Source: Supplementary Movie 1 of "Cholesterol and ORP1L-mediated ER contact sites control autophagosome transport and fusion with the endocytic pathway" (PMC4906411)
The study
The authors change cholesterol levels in cultured human cells and manipulate proteins of late endosomes and the ER, then test how autophagic vacuoles are positioned, transported and fused with the endocytic pathway.

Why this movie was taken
It is the untreated control for two companion movies of cells with altered cholesterol. Living MelJuSo (human melanoma) cells, grown in normal medium with serum, express mCherry-LC3, which marks autophagic vacuoles (red). Lysotracker green labels acidic late endosomes and lysosomes (green); the caption does not name this dye, but the text and methods do. Overlap of the two appears yellow. Single merged panel, confocal microscope, 63x. One image about every 10 s for about 8 min (46 frames). No scale bar is given for the movie.

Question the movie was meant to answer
Under normal culture conditions, where in the cell are the LC3-marked vesicles, how do they move over several minutes, and do they carry the acidic-compartment label?

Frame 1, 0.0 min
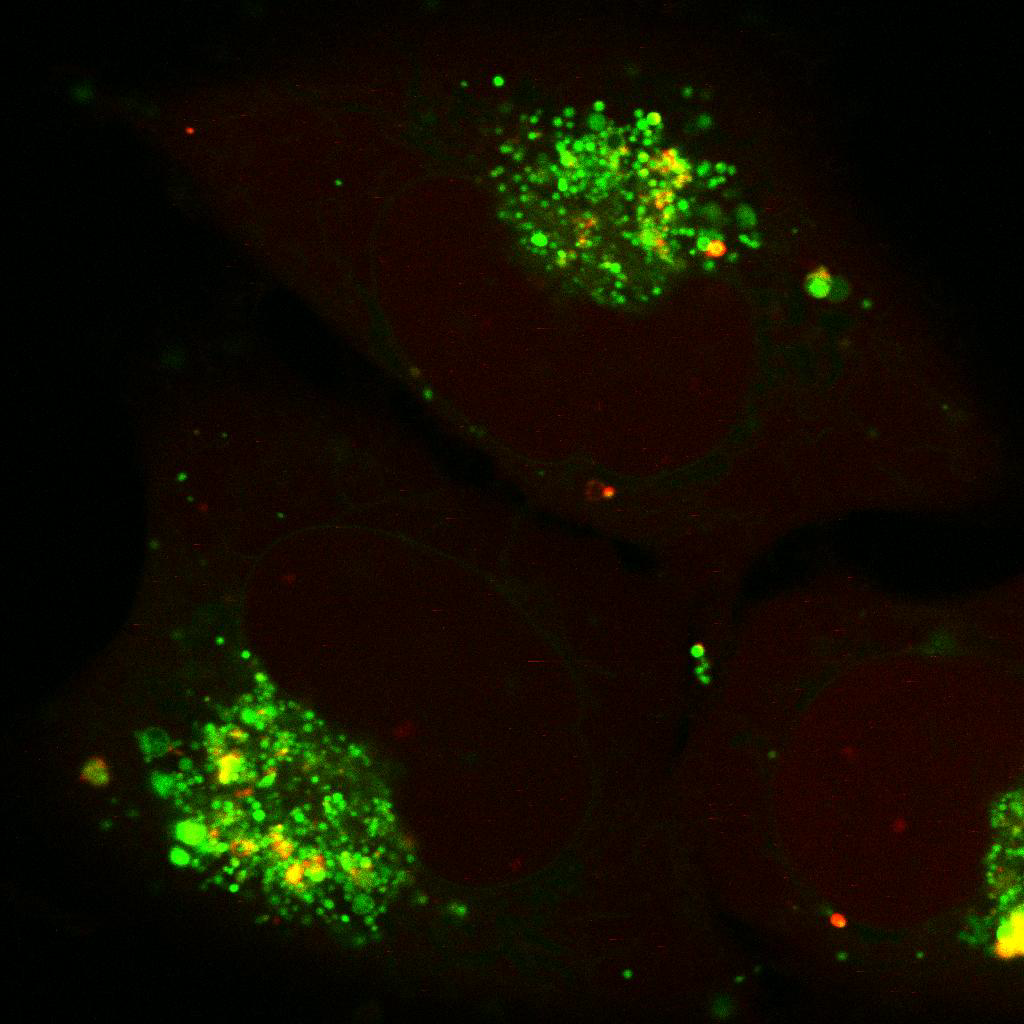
These melanoma cells keep most of their acidic late endosomes and lysosomes gathered beside the nucleus, and most of their LC3-marked autophagic vacuoles sit in the same crowd. In one cell the cluster nestles in an indentation of the nucleus, probably around the centrosome, where microtubule minus ends converge.

From other work, autophagosomes form throughout the cytoplasm as LC3 is lipidated onto their membranes. Dynein carries them inward, kinesins can pull them outward, and fusion with late endosomes or lysosomes delivers acid and hydrolases. Cholesterol sensing and ER contacts can tip this balance, so this serum-fed control sets the baseline for position, movement and acidification.

Unlipidated LC3 probably accounts for the faint mCherry haze in cytosol and nuclei. Within the clusters, LC3 patches often coincide with Lysotracker, consistent with autophagic vacuoles that have already fused and acidified; mCherry survives acid, so its signal would persist there. Crowding could also make separate neighbours appear merged. A few LC3 structures lie away from the clusters: some largely lack Lysotracker, perhaps autophagosomes not yet fused, while others already carry both labels. A small LC3 ring beside a nucleus shows both conditions at once: the ring itself lacks Lysotracker, but the bright LC3 spot attached to it carries a Lysotracker patch on one side. One frame cannot show whether any are travelling.

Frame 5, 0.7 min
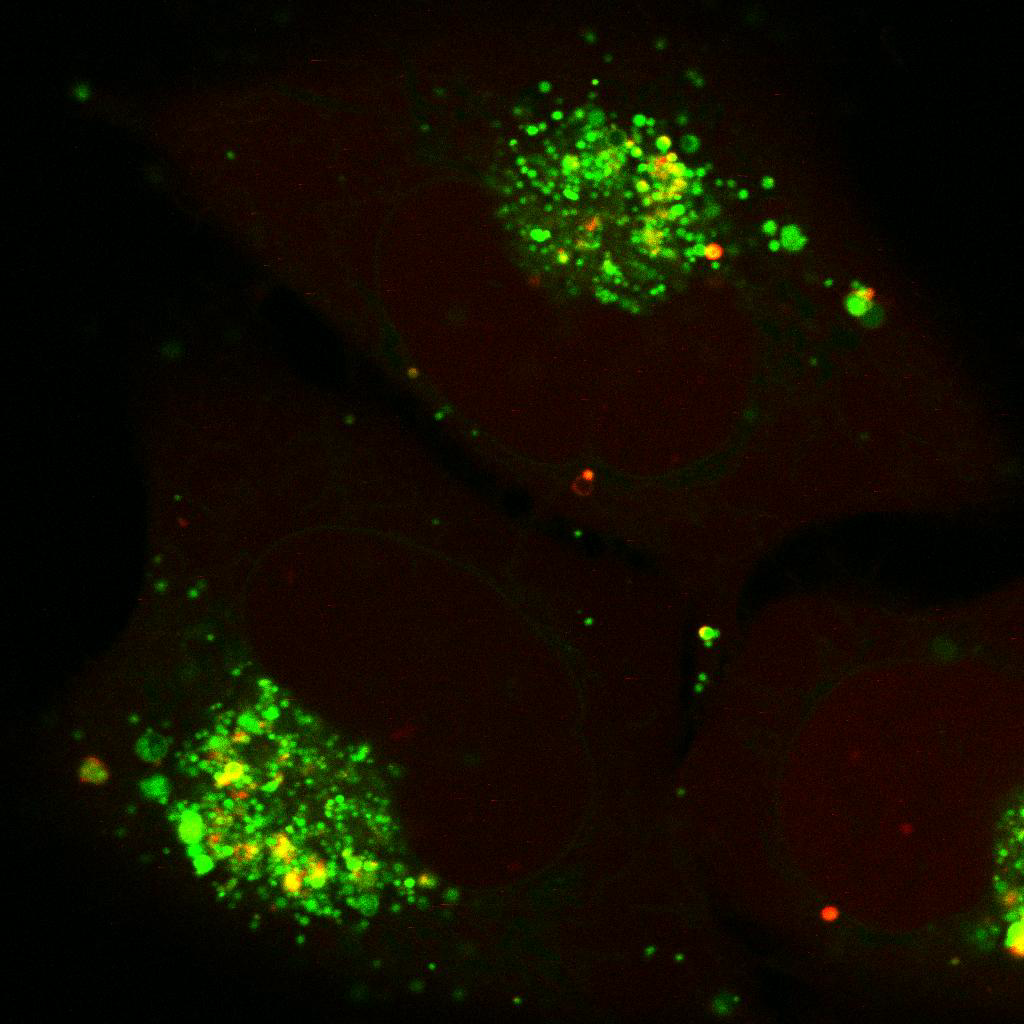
Individual acidic vesicles can leave the perinuclear crowd within seconds while the crowd itself holds its position, as expected if inward and outward pulls balance across the population. In the upper cell, several large Lysotracker-positive compartments pull away from the cluster's outer edge, probably by kinesin.

Ahead of them, an LC3 patch and its two attached acidic compartments move outward as one unit. It barely moves at first, then advances in uneven steps, the largest in the last ten seconds. This suggests intermittent motor engagement, and shows that LC3-marked material can travel outward after meeting acidic compartments; whether the partners have fused or are only tethered is unresolved.

The LC3 ring keeps its bright spot as the pair pivots close to the nucleus, so the two are probably joined. The spot's Lysotracker patch stays with it through the pivot while the ring still shows none, which fits an unacidified autophagosome attached to a vacuole that has already met an acidic compartment. In the neighbouring cell, the solitary LC3 vesicle shifts along the nuclear border and comes about halfway back, with little net transport. Not every LC3 vesicle is therefore being hauled inward.

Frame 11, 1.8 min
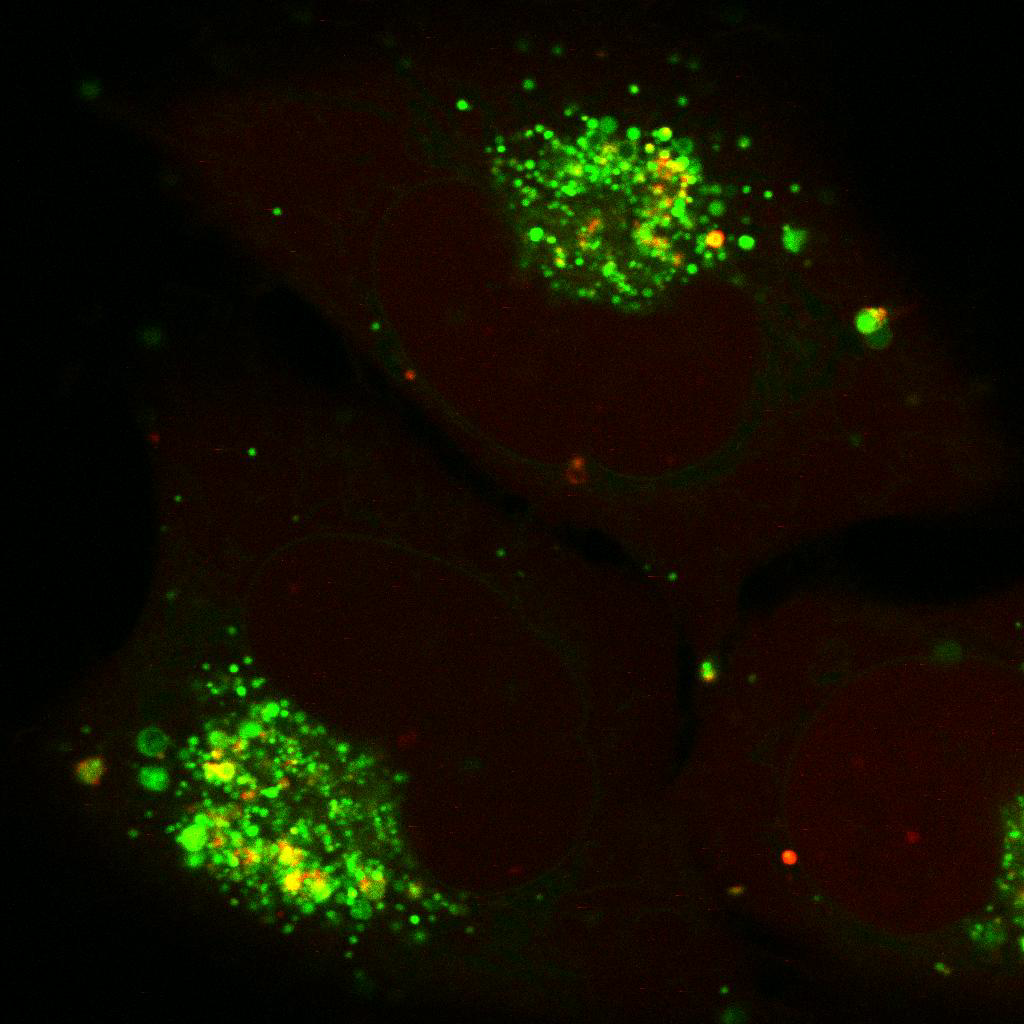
The cells now move LC3 vesicles in both labelled states over long distances, without emptying the perinuclear crowd. In the neighbouring cell, the solitary LC3 vesicle that had merely wavered now advances along the nuclear border over about 50 seconds, with one pause, then stops. Its path leads away from that cell's visible acidic cluster and it shows at most a faint Lysotracker patch, so an LC3 vacuole with little acid label can also escape inward hauling, probably by switching motors or tracks.

A vesicle carrying both labels creeps steadily along the edge between cells. In the upper cell, the linked LC3 and acidic unit edges farther outward; their signals overlap more, though closer apposition would look the same as fusion. From about 0.9 minutes a dim, straight LC3 streak without Lysotracker reaches outward from the unit's LC3 patch in some images, perhaps a membrane tubule drawn along a microtubule. One acidic compartment behind the unit reverses after 1.1 minutes and returns toward the cluster, supporting competing inward and outward pulls.

The LC3 ring and its spot dim together and the spot's Lysotracker is lost with them, probably because the pair leaves focus, so this is not evidence of fusion or of a change in acidity.

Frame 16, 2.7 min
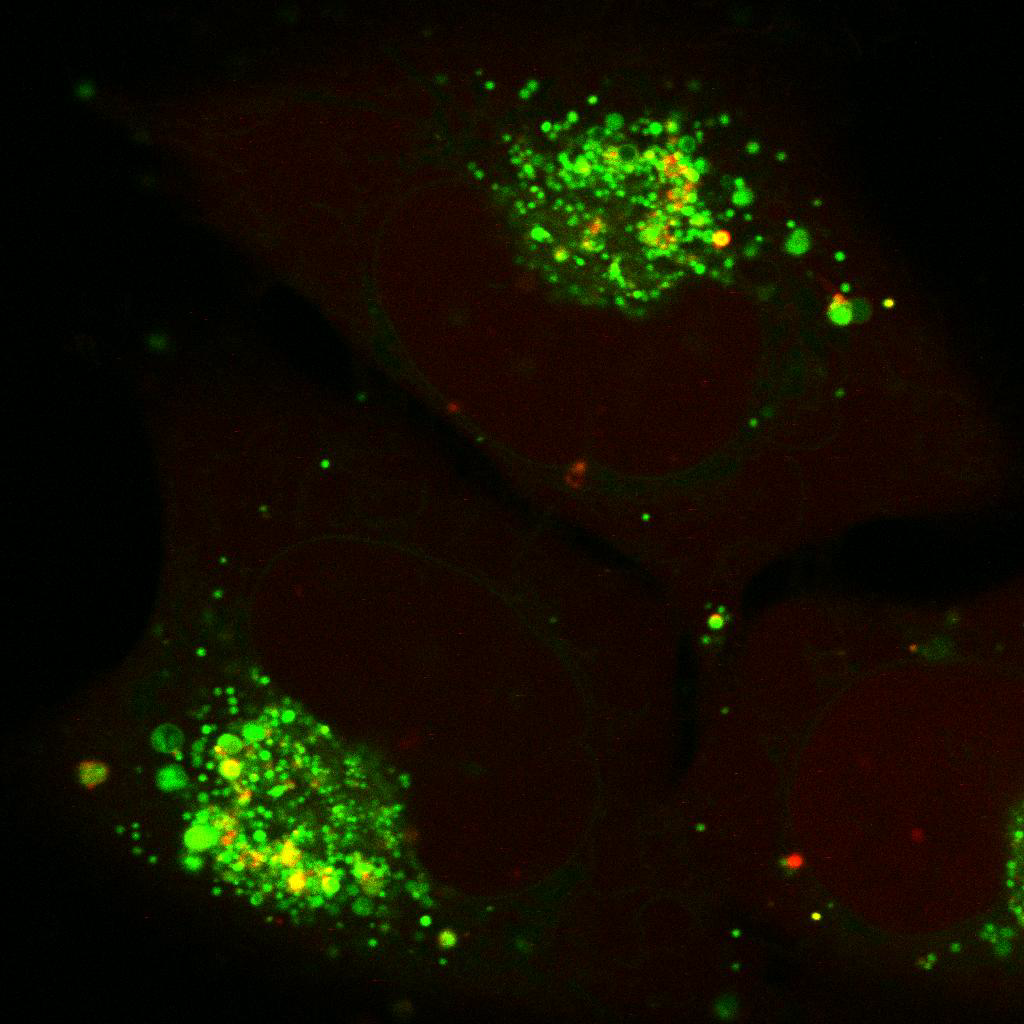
LC3-marked vesicles now reverse and change pace as they move, so the same cell sends some inward and others away from its acidic crowd. In the upper cell, the linked LC3 and acidic unit retreats toward the cluster for about 30 seconds, then nearly stalls. Its LC3 patch and brightest acidic partner look distinct again, so the overlap noted at 1.8 minutes was probably apposition rather than fusion. A small vesicle carrying both labels enters the plane farther out and also moves inward, slowing near this unit. Dynein probably dominates on both for now.

Beside the same nucleus, a small LC3 vesicle lacking clear Lysotracker first backs up, then runs along the nuclear border away from the cluster, fastest in the last ten seconds.

In the neighbouring cell, the solitary LC3 vesicle barely moves while a second LC3-positive vesicle comes close. It ends with faint Lysotracker at one side, consistent with contact but not yet fusion. The LC3 ring sharpens again, supporting a focus change.

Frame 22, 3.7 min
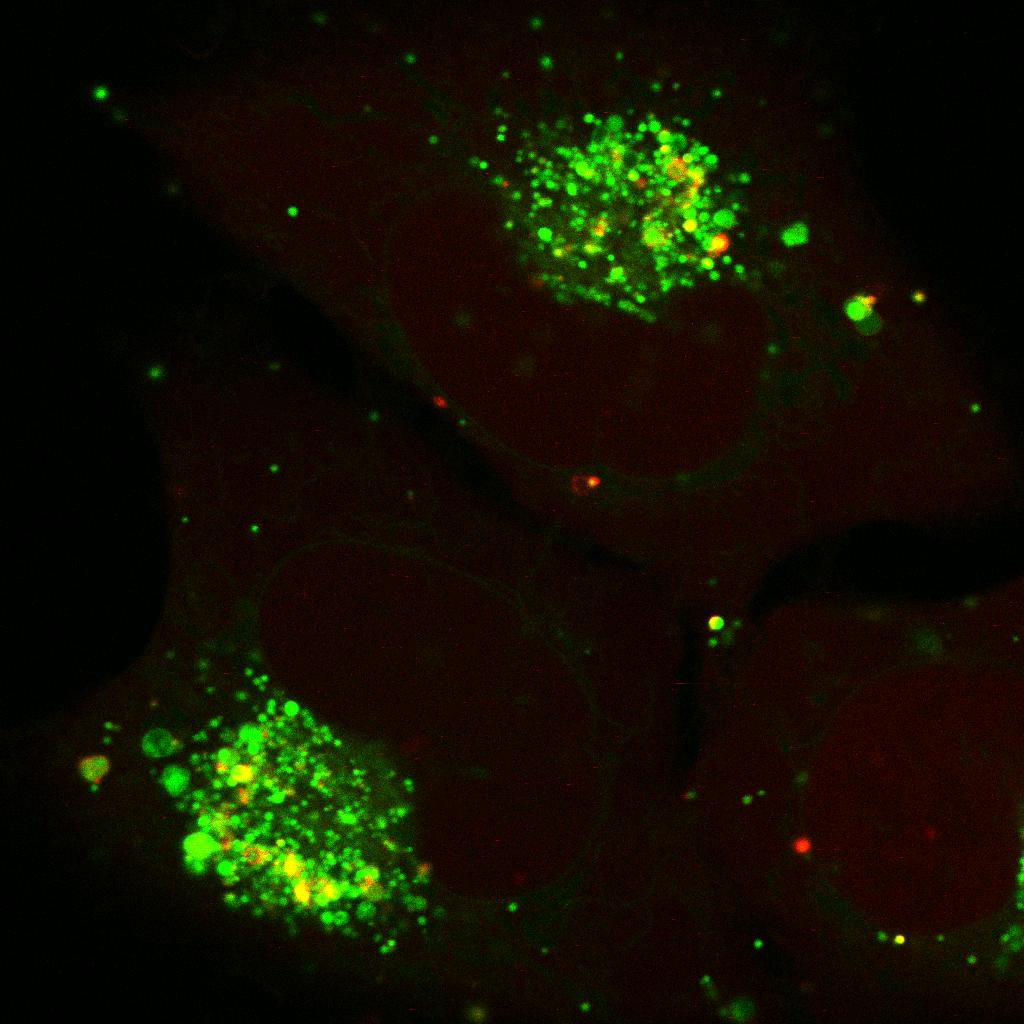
Vesicles carrying LC3 keep changing direction, so much of this minute's motion cancels, as expected if opposing motors trade control. Beneath the right-hand nucleus, a small vesicle carrying both labels appears to run inward toward that cell's acidic cluster, fastest around 3.1 minutes, then turns back after 3.4 minutes. The double-labelled vesicle between cells shifts away and returns. The LC3 vesicle beside the upper nucleus does the reverse of its last run: it slides back along the nuclear border until about 3.6 minutes, then springs forward again in the last ten seconds.

The solitary LC3 vesicle slides back along its nuclear border toward its cell's crowd by 3.2 minutes, then recoils by 3.4 minutes. A Lysotracker patch marks one edge at 3.0 to 3.2 minutes and small acidic vesicles touch it until 3.6 minutes, yet it ends round, without visible Lysotracker at its side. These contacts therefore probably did not lead to stable fusion.

In the upper cell, the linked LC3 and acidic unit jumps outward within ten seconds, then stalls while staying assembled, its partners turned around one another. That supports durable tethering. The LC3 ring's spot brightens abruptly in the last image, with Lysotracker on the side facing the ring. Refocusing explains both, so the spot probably kept its acidic partner rather than acidifying now.

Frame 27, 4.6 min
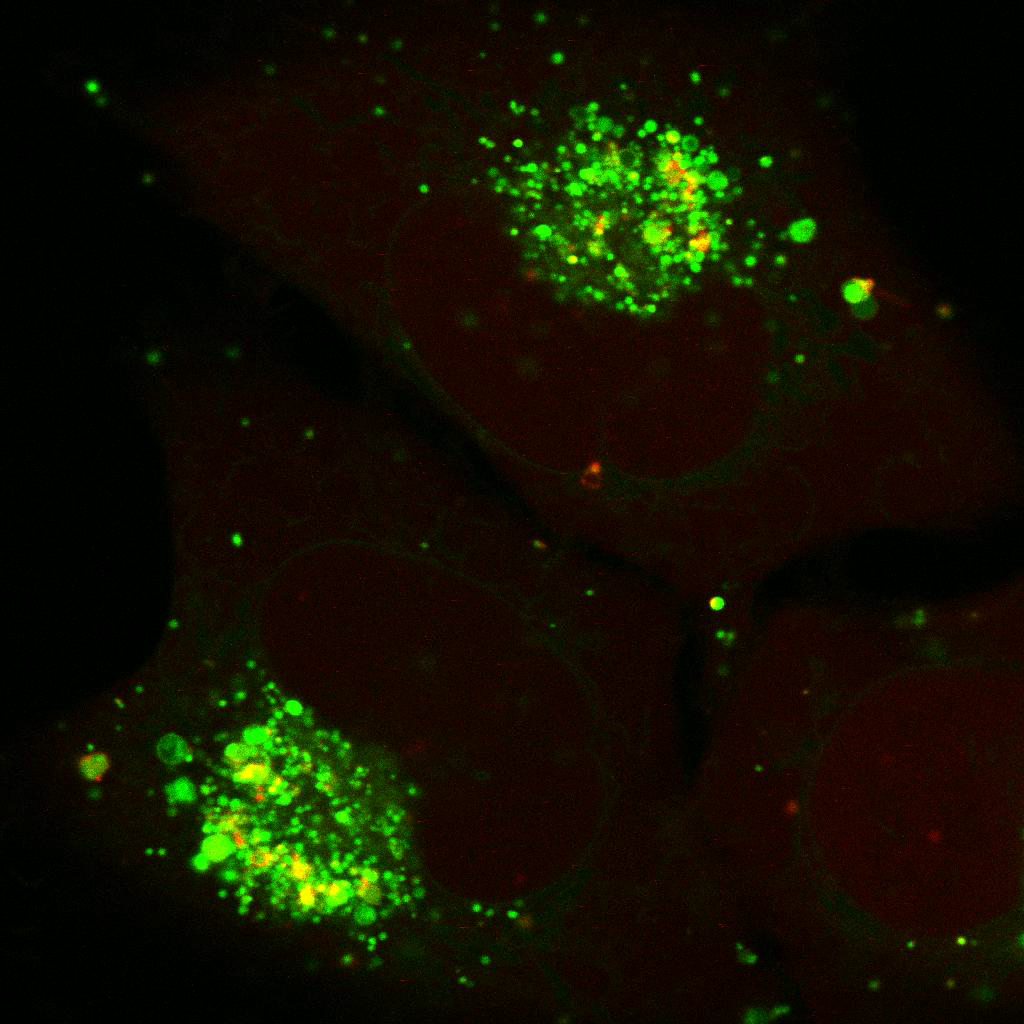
Both labelled states of LC3 vesicle still travel in each direction, while the main crowds stay put. Beneath the right-hand nucleus, the small double-labelled vesicle turns inward again, pauses from 4.1 to 4.4 minutes, then advances in the last ten seconds toward its cell's acidic cluster, probably on dynein. In the same cell, the solitary LC3 vesicle waits, runs along the nuclear border until 4.3 minutes, then stalls. It dims but gains no clear Lysotracker; focus or bleaching could explain the dimming.

In the upper cell, the small vesicle that had approached the linked LC3 and acidic unit drifts farther outward and blurs. The unit itself shifts briefly, then nearly stops, its partners still together. Several small acidic vesicles spread from the cluster's outer edge, so the crowd exchanges members without dispersing.

The LC3 ring's spot fades within ten seconds and partly returns as the pair pivots, favouring focus or orientation over acidification as the cause of its earlier brightening.

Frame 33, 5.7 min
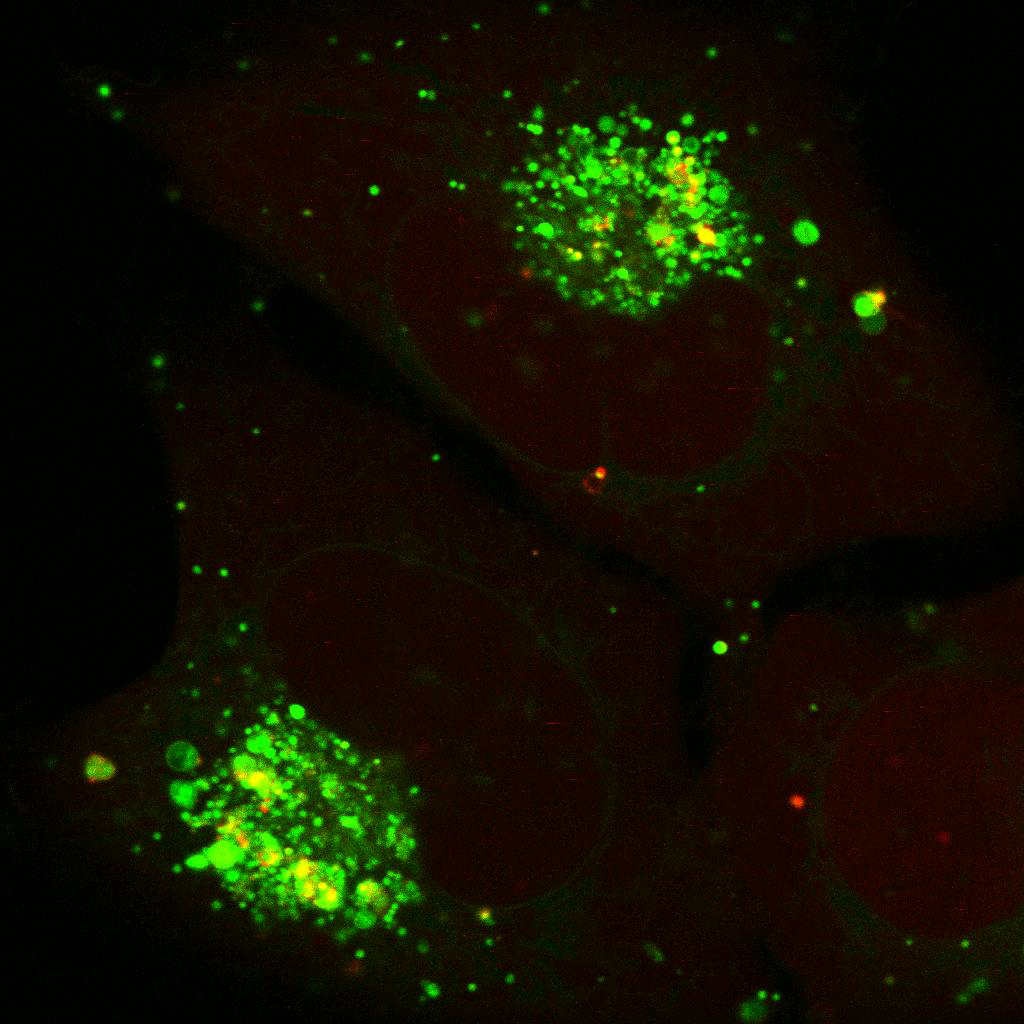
The upper cell now brings a second LC3 carrier to its linked LC3 and acidic unit, so autophagic and acidic compartments can meet well outside the perinuclear crowd. The small double-labelled vesicle, probably the one that drifted away earlier, returns inward between 5.0 and 5.5 minutes and ends against the unit's LC3 patch. Contact is clear; fusion is not.

Within that cell's crowd, an LC3 patch overlaps Lysotracker more strongly from 4.8 minutes and stays so, consistent with fusion and acidification, though acidic neighbours packing over it would look similar.

In the lower cell, a double-labelled vesicle beneath the nucleus moves toward the cluster as it comes into focus. The one between cells runs along the edge after 5.0 minutes, then stops.

The solitary LC3 vesicle runs farther along its nuclear border until 5.0 minutes, doubles back by 5.5 minutes and then holds still. It re-brightens without clear Lysotracker, so its earlier dimming was probably focus, not bleaching. The LC3 ring's spot brightens too, and from 5.5 minutes a sharp Lysotracker patch sits on the side facing the ring while the ring stays unlabelled. The spot is therefore probably a vacuole touching or merged with an acidic compartment, and its return may only reflect focus.

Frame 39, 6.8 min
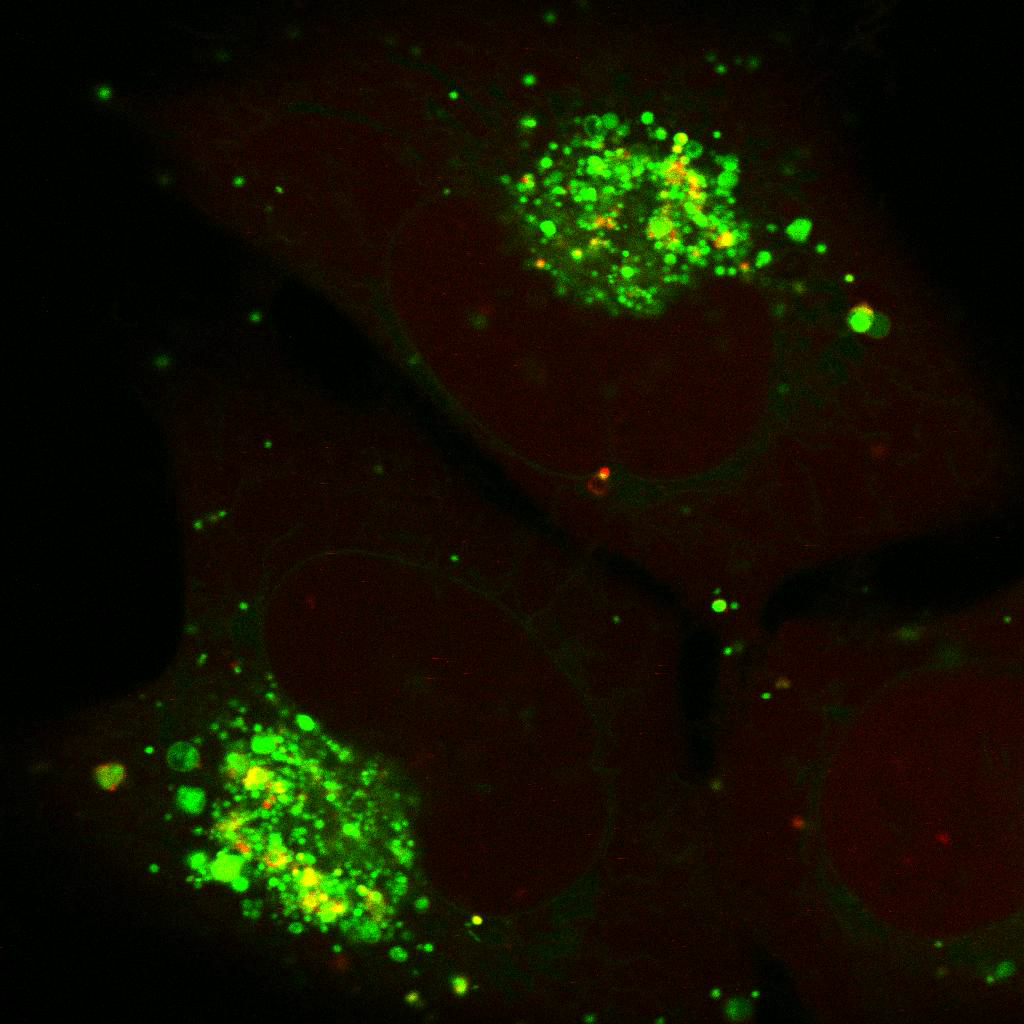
Meetings between LC3 carriers and acidic compartments can be temporary. In the upper cell, a small double-labelled vesicle stands apart from the linked LC3 and acidic unit by 6.6 minutes, then lies closer to the perinuclear cluster. If it is the vesicle that docked by 5.7 minutes, that contact did not end in complete fusion. The unit's remaining LC3 now caps its brightest acidic partner, consistent with lasting tethering or rotation.

In the lower cell, a large double-labelled body shifts slightly toward the cluster after 6.0 minutes, but the whole cell drifts the same way, so little of this need be active transport. Two smaller double-labelled vesicles appear beneath this crowd, probably by entering focus.

The solitary LC3 vesicle reverses and runs back along the nuclear border toward its cell's crowd until 6.0 minutes, then stalls; a Lysotracker patch brightens at one edge around 6.4 minutes without lasting. The vesicle between cells also reverses, stepping back along the edge and creeping on before a recoil in the last ten seconds. The LC3 ring's spot now holds its Lysotracker patch in every image, always on the ring-facing side, so an LC3 vacuole and an acidic compartment can stay joined without the neighbouring ring acidifying. Both main crowds hold position.

